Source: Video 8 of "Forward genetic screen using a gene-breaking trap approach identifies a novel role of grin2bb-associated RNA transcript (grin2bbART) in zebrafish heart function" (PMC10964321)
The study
The authors screen zebrafish carrying gene-breaking transposon insertions and study one line (bh), whose insertion lies in intron 2 of grin2bb, a gene for an NMDA receptor subunit. They compare homozygous bh-/- fish with wild-type siblings.

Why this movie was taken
To follow calcium in the heart of a living, anaesthetised embryo at 2 days post fertilization, injected with the calcium indicator Calcium Green-1 dextran (brighter when calcium rises). Single grayscale panel, two-dimensional laser scanning confocal imaging, 20x objective, excitation 488 nm, emission 510 nm. The methods give both 30 Hz and 12 frames per second, so the true frame interval is unsure. Many frames in the file are repeats. No clock or scale bar is visible in the frames supplied.

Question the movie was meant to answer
How does the calcium signal in the heart behave over time, and how does it relate to heart movement?

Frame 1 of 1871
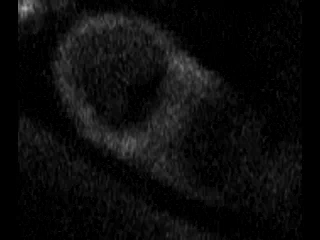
The heart of this 2-day-old embryo is a two-chambered pump whose myocardial wall is only about one to two cells thick at this age. From other work, pacemaker cells at the inflow end fire spontaneously, and the action potential crosses the atrium through gap junctions, slows at the atrioventricular canal, then excites the ventricle (PMC2430899). In each cardiomyocyte, depolarisation opens L-type channels, the calcium that enters binds troponin and lets the myofilaments shorten, and pumps and exchangers then clear it so the wall relaxes. Calcium Green-1 follows that cycle. The comparison asks whether disrupting grin2bb, an NMDA receptor subunit gene, alters it, but this fish's genotype is uncertain.

Here one chamber, probably the ventricle, is cut through as a closed, fairly compact ring of myocardium around its lumen, with a fainter neighbouring chamber or inflow region adjoining it. The complete ring, its thick wall and its moderate signal could fit a chamber late in contraction or just beginning to relax, but one frame cannot establish the phase or a resting calcium level. The somewhat brighter junction between the chambers may simply hold more tissue in the optical plane: a single-wavelength dye also brightens when the wall thickens or moves into focus.

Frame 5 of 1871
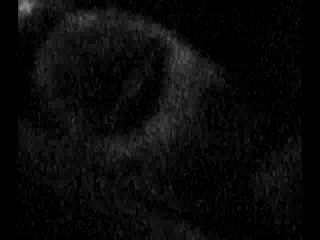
The ring-shaped chamber is relaxing and filling: its free wall has swung outward, away from the neighbouring chamber, and the lumen has widened, while the junction side has stayed nearly in place as if anchored there. The first frame therefore caught this chamber at the end of contraction or the start of relaxation. The adjoining chamber's lower wall has faded or left the optical plane, so I cannot tell whether that chamber is emptying into this one.

The free wall is also much fainter and more diffuse, as expected if pumps and exchangers are clearing calcium and the myofilaments are letting go. Stretch would do the same, by spreading the dye through a thinner wall or tilting it out of focus. The junction, which moved least, kept most of its signal, so movement probably explains much of the dimming. A faint strand in the lumen could be blood or endocardium.

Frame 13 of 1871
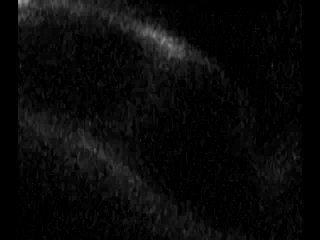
The heart has expanded in this plane, probably as the ring-shaped chamber relaxes further and fills. After staying almost unchanged at first, the closed ring opened abruptly. The thick wall on its junction side has largely gone, and two long, separated walls now flank one broad cavity, with only a faint trace of tissue crossing it where the junction was. The junction is therefore not anchored, as I proposed. The heart may instead have swung or rotated as it beat, bringing a section through both chambers and their connection into focus. I cannot tell these apart, or say which way blood is moving.

The outer wall beside the old junction is now the brightest part of the myocardium, while the opposite wall stays dim. Filling should stretch and dim a wall, so this patch could be cardiomyocytes beginning a calcium rise before they shorten. Equally, the junction tissue may have folded into the focal plane there. Contraction following soon after would favour calcium.

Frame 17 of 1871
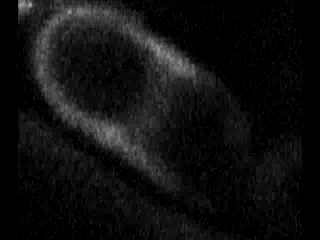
The ring-shaped chamber is now probably contracting. Its end wall has come back into view, the long wall opposite the bright patch has moved sharply inward, and the lumen has shrunk within a thicker, well-defined wall. The change was abrupt and was followed by little further movement, as expected if coupled cardiomyocytes shorten almost together. Because the end wall probably lay outside the field at peak expansion, the broad cavity I described was partly a filled chamber only partly in view.

Calcium Green-1 signal has risen around most of this wall, consistent with a calcium transient driving shortening. Contraction following the early bright patch modestly favours calcium there, but bright tissue now flanks both sides of the junction, so denser or folded myocardium remains possible. Thickening and refocusing could also brighten the wall, and signal and movement changed too closely together to order. The neighbouring chamber stays dim and its outer wall has moved less, perhaps because it is in a different phase or out of focus.

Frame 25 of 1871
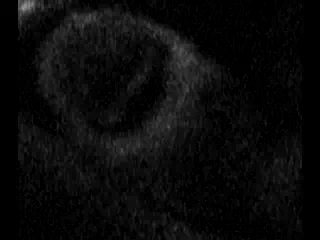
The ring-shaped chamber has probably finished contracting and is now relaxing and filling. Its end wall first drew in toward the neighbouring chamber, with the lumen still compact, then swung back out as the lumen widened and the junction side shifted toward the neighbour. The heart now closely resembles its second view (frame 5), so one full beat has probably been captured.

Calcium Green-1 signal was already falling while the chamber was still compact, and fell further as it expanded. That order fits pumps and exchangers clearing calcium before the myofilaments let go, and stretch alone would not explain the early dimming. A shift in focus still could, because the heart was moving.

The neighbour's walls have almost disappeared, most simply because they have left the optical plane. Atrial contraction would be expected later, at the end of filling; the abrupt last expansion seen at frame 13, just before this chamber closed, is the better candidate for it. The faint lumen strand has returned at a similar phase, favouring a fixed structure such as endocardium over passing blood, though neither is proven.

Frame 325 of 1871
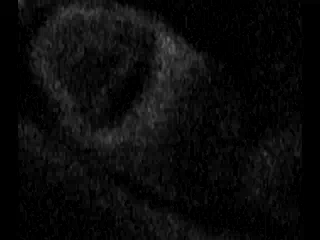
The heart is still cycling through the same calcium and mechanical sequence, about fourteen beats later. Those beats came quite evenly, 19 to 25 file frames apart. At a similar filling phase, the ring-shaped chamber has nearly the same form and low Calcium Green-1 signal as before, so the wall shows no obvious calcium build-up, dye loss or failure to relax.

In this beat the outer wall beside the junction again brightened first, near peak filling, and the opposite wall followed. Both flanks were at their brightest once they had drawn together but while the end wall was still out of view. The signal then fell by about half in the junction-side flank, and by a third in the opposite one, with hardly any further change in width, before the chamber reopened. Signal therefore does not simply track how far the wall has closed, which strengthens the case for calcium being cleared ahead of relaxation. The recurring early patch could mark activation entering near the atrioventricular canal, but a reproducible swing through focus could mimic that. The faint lumen strand recurs too, favouring endocardium.

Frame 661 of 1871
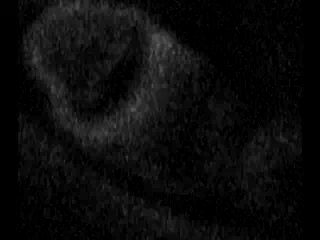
The heart keeps its calcium handling but its rhythm is not perfectly steady. Most beats since the last view came 19 to 25 file frames apart, but one followed an unusually long filling phase of about 33 frames (contraction near frame 417). Just before this view another came early, after about 15 frames (near frame 625), and was followed by a gap of about 30. An early beat followed by a long gap suggests premature excitation with a compensatory pause, though ordinary variation in the pacemaker could do the same. The early contraction still carried a full Calcium Green-1 rise, so the cardiomyocytes had recovered enough to respond.

The ring-shaped chamber is now reopening with a similarly low signal. In this beat the signal stayed low through slow filling, then rose quickly, first beside the junction, next along both flanks. It fell by about a third while the ring stayed compact, so calcium clearance still seems to lead relaxation. Excitation spreading from the atrioventricular canal across the ventricle to the outflow tract is known at this age (PMC2430899), but the end wall was out of view early on, so the spread is unproven here.

The neighbour's walls again came into view as the ring contracted and faded as it filled. Its cavity narrowed along with the ring rather than enlarging, so I cannot claim that the two chambers are seen alternating.

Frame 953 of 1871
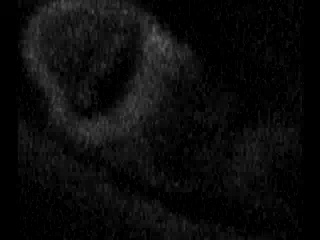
The heart has gone on beating with the same calcium cycle, at intervals that vary moderately, from about 16 to 27 file frames. Early in relaxation the ring-shaped chamber again has nearly the same form and similarly low Calcium Green-1 signal, with no sign of calcium accumulation or weakening contraction. Beating of this kind cannot tell us the fish's genotype.

In this beat the myocardium beside the junction brightened near peak filling. Both flanks then reached their strongest signal as they drew together, with the end wall still out of view, and had dimmed by a third to almost a half in the next view although they had not moved apart. Calcium therefore probably peaks early in contraction, as expected if troponin binding and crossbridge cycling lag behind calcium entry.

The signal dropped again as the lumen widened and the junction side shifted. Because so much of the fall came before any widening, this beat also supports clearance leading relaxation, although a shift in focus could contribute. The neighbour's faint outer wall appeared during contraction and vanished with relaxation, which reports its passage through the optical plane more surely than any contraction of its own.

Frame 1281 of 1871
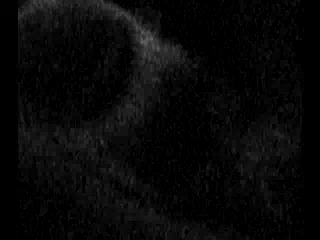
The heart has stopped beating. Contractions continued after the last view at 16 to 30 file frames apart, the last one peaking near frame 1205; the ring-shaped chamber then relaxed, settled by about frame 1230, and has stayed there for more than three ordinary cycles. Its lumen is wide, its far wall is out of view or very faint, and its myocardium keeps a low Calcium Green-1 signal. There is no calcium rise around the ring, no inward movement and none of the abrupt expansion that came before earlier contractions. The neighbouring chamber is open and still, with no contraction visible. The microscope's own intensity trace of this recording, shown in the paper's Video 9, is flat here too, so irregular file timing does not explain the pause.

The cardiomyocytes are therefore probably not being excited: calcium rising without shortening would point to the myofilaments, and calcium staying high would point to failed clearance. With neither chamber seen to move, silence of the pacemaker or atrium fits somewhat better than block at the atrioventricular canal, though the neighbour is too faint and too near the edge of focus to settle it. Anaesthesia or a defect in this fish could be responsible; nothing here links the pause to grin2bb.

The junction patch stays brightest without a contraction following, so its standing brightness probably reflects denser or better-focused tissue. In beating it roughly doubled above this level, and that extra rise is the part that could report activation.

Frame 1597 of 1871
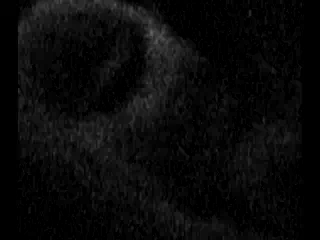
The heart has just restarted after a long standstill. The same wide lumen and low Calcium Green-1 signal persisted, without a single beat, until about frame 1581; the gap from the last contraction to this one was about 384 file frames, the time of some 17 ordinary cycles. That is far too long for one filling phase, so this was a genuine pause, and resting calcium did not creep up during it.

The first beat came back at full strength. The myocardium beside the junction brightened strongly while the chamber was still wide, with a weaker rise along the opposite flank. That extra signal fits early calcium entry, although the patch also changed shape, so tissue movement contributes. The ring then closed abruptly with signal all around its wall, as bright as in the strongest beats before the pause.

The signal next fell while the ring stayed fairly compact, and again as the lumen reopened, supporting clearance ahead of relaxation. Excitation, contraction and calcium removal therefore all recovered at once, which points to a fault in triggering the beat rather than in the contractile machinery. The genotype remains unresolved.

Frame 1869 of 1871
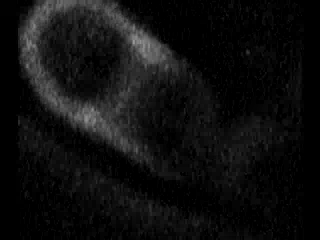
The heart ends the recording beating faster than before its pause. Since the restart, contractions have come about 16 file frames apart on average, against about 22 before, a rate roughly a third higher, with some sign of easing toward the end. The file runs evenly against the microscope's own trace in the paper's Video 9, so this is a real shortening of the cycle, mostly at the expense of the long, slow filling phase. A rebound of the pacemaker after its silence is one possible reason.

Each closure of the ring-shaped chamber is accompanied by a rise in Calcium Green-1 signal. In the last two, close together, the signal drops sharply between them as the lumen reopens, so the cardiomyocytes are still clearing calcium and relaxing at the faster pace. In both, the patch beside the junction leads while the opposite flank lags. In the earlier one the patch was already bright while the chamber was still wide, which again supports calcium rising ahead of most shortening, although tissue swinging into focus could contribute to the apparent spread.

The neighbour's faint outer wall still appears with contraction, without showing that the chambers alternate. Calcium and movement remain coupled, but that coupling alone cannot reveal genotype or a grin2bb effect, and Video 9 shows this same heart, so it offers no control.

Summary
The heart runs on excitation-contraction coupling: calcium enters electrically coupled cardiomyocytes, drives shortening, and is removed so the wall can relax and refill. From frame 1 to about frame 1205 the ring-shaped chamber, probably the ventricle, beat 54 times, on average 22 file frames apart, with some irregularity, including one beat that came early and was followed by a long gap (frames 613 to 657). In each beat examined, Calcium Green-1 rose beside the junction near peak filling, then along both flanks, and fell before or as the lumen reopened.

The heart then stopped. No beat occurs between the contractions near frames 1205 and 1589, the time of about 17 ordinary cycles, while the chamber stayed dilated with low, slightly declining signal (frame 1281). The images keep changing in noise, and the paper's Video 9 shows the same pause on the microscope's own trace of this recording, so it is real. Contraction then resumed at full strength and continued to the end about 16 frames apart, a rate roughly a third higher than before. The neighbouring chamber, probably the atrium, stayed too faint and too shifted by heart movement to show a contraction of its own.

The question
The movie answers partly. Calcium signal and movement were coupled: each contraction carried a signal rise (frames 17, 325 and 1869), and during the pause both were absent together (frame 1281). When the beats before the pause are averaged by phase, the flank signal reaches half its rise about one to two file frames before the chamber reaches half its narrowing, and falls by half two to three frames before it has half reopened. This fits calcium leading shortening and being cleared ahead of relaxation. Motion, thickening and focus also alter a single-wavelength dye, so exact delays and true calcium amplitudes cannot be measured. The file runs evenly, so intervals can be compared, but the trace's blurred time axis leaves two readings: a pause of about 20 s with rates near 50 then 69 beats per minute, or about 10 s with rates near 100 then 138. Unknown genotype prevents any conclusion about grin2bb, and Video 9 is the same heart rather than a control.

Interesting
1. The heart paused, then restarted. Missing calcium transients along with missing contraction suggest failed excitation rather than myofilament failure, and the immediate full-strength beat supports that. With neither chamber seen to move, pacemaker or atrial silence seems likelier than atrioventricular block. I am confident of the pause, not its cause. Anaesthesia is an alternative, although in other 2- to 3-day-old embryos 0.6 mM tricaine barely changed heart rate (129 against 133 beats per minute; PMC13498993); a vagal reflex or the mutation are others. Simultaneous voltage imaging of both chambers, varied anaesthetic doses and atropine, repeated across genotypes, would test this.

2. Beats after the pause were faster, about 15 to 16 file frames apart at first and about 17 to 18 near the end. I am confident of the shortening. Pacemaker rebound or recovery from inhibition is a guess; repeated pauses with electrical recording would show whether it always follows them.

3. Signal repeatedly appeared first beside the junction. At this age excitation is known to cross the ventricle from the atrioventricular canal to the outflow tract (PMC2430899), so this could be its entry. Confidence is low: the patch also stays brightest during the pause (frame 1281), so denser or better-focused tissue contributes, though beats roughly double it. Fast volumetric imaging with a ratiometric indicator, with contraction blocked (for example by blebbistatin or tnnt2a knockdown), would remove the motion.

